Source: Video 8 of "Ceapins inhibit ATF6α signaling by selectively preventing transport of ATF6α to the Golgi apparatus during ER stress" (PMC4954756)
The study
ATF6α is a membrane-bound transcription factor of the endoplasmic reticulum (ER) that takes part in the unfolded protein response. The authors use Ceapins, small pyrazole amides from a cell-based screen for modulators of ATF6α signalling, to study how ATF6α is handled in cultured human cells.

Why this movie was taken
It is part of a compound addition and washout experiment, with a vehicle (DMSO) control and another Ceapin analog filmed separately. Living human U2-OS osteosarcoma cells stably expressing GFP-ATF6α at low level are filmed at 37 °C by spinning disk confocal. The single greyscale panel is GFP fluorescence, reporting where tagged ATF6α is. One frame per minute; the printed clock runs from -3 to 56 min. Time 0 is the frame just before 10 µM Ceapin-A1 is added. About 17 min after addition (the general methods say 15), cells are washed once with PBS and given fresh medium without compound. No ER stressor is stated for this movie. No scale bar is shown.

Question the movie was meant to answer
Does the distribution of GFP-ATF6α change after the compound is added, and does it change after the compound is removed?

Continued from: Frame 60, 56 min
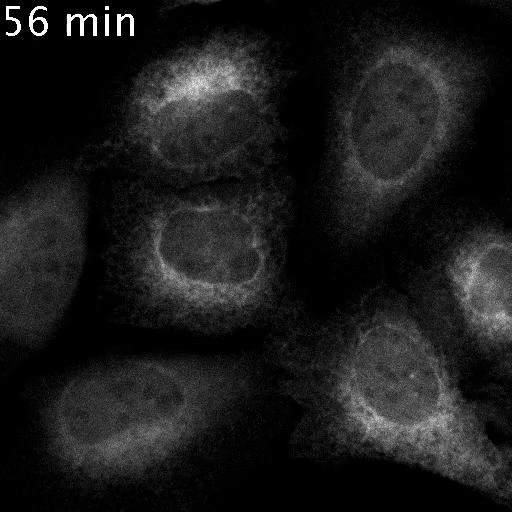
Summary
ATF6α is an ER-membrane stress sensor; in other work, stress sends it to the Golgi, where cleavage frees a nuclear transcription factor. Before compound (–3 to 0 min), GFP-ATF6α lines nuclear envelopes and fills the perinuclear ER. Within a minute of Ceapin-A1 addition, it begins gathering into foci. By 2 min, diffuse ER signal falls slightly as foci brighten while each main cell's total stays nearly constant, so existing protein is probably being captured. All cells in view respond by 6 min; clusters then persist, with some coarsening, through 19 min.

The wash labels appear at 19 min (PBS) and 20 min (fresh medium). Foci fade sharply by 21 min and most are gone by 22 min, while the ER network and envelope rims refill. Recovery is largely complete by about 25 min; brighter zones around the lower right nucleus persist to the end. The ER distribution holds to 56 min without a new wave of foci. Nuclei never clearly brighten relative to the ER, so no strong activation is evident.

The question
Yes to both parts, and the movie answers clearly for distribution. GFP-ATF6α moves from diffuse ER into foci after Ceapin-A1 (–3 versus 6 and 18 min; onset at 1 min), and returns after removal (18 versus 22, 34 and 56 min). The same cells show both changes, making each its own control. Focus changes alone cannot explain them, since foci and smooth envelopes are each seen in sharp planes.

The separately filmed vehicle control, taken through addition, PBS and fresh medium, shows no foci, only a brief dimming and softening around the wash, so handling is not the cause. A second Ceapin-A1 movie, of cells pretreated with vehicle, shows the same gain and loss of foci. Without markers, the foci cannot be identified here; later work places Ceapin-induced foci at peroxisomes through ABCD3 [PMC6588346]. Without a stressor, the movie does not test whether clustering blocks signalling or whether released ATF6α works again.

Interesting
1. ATF6α along the nuclear envelope also becomes beaded (6 min) and smooths again after washout. The envelope pool may be captured in place or drain to nearby sites. The beading is clear; its mechanism is uncertain. Faster imaging with envelope, ER and peroxisome markers could test this.

2. Release is fast: most foci vanish within two to three minutes of the wash labels. A slow second phase is doubtful. In the lower right cell, patches along the lower envelope soften over about ten minutes and then stay brighter than before compound, while the spot on the other side of the nucleus was already there before compound. Dense ER may account for much of what remains. Tracking cluster intensity in z-stacks, with an ER marker and controlled perfusion, would help.

3. Released ATF6α stays in the ER without visible Golgi or nuclear accumulation, so clustering and release may not themselves trigger activation. In the study's ER stressor movie, ATF6α concentrates beside the nucleus within about 20 to 30 min and the envelope outlines fade over the following half hour; neither is seen here. Confidence is moderate, because weak cleavage could be missed and the movie ends 36 min after release. Cleavage blots and target-gene measurements after washout, with and without a stressor, would test both activation and regained competence.

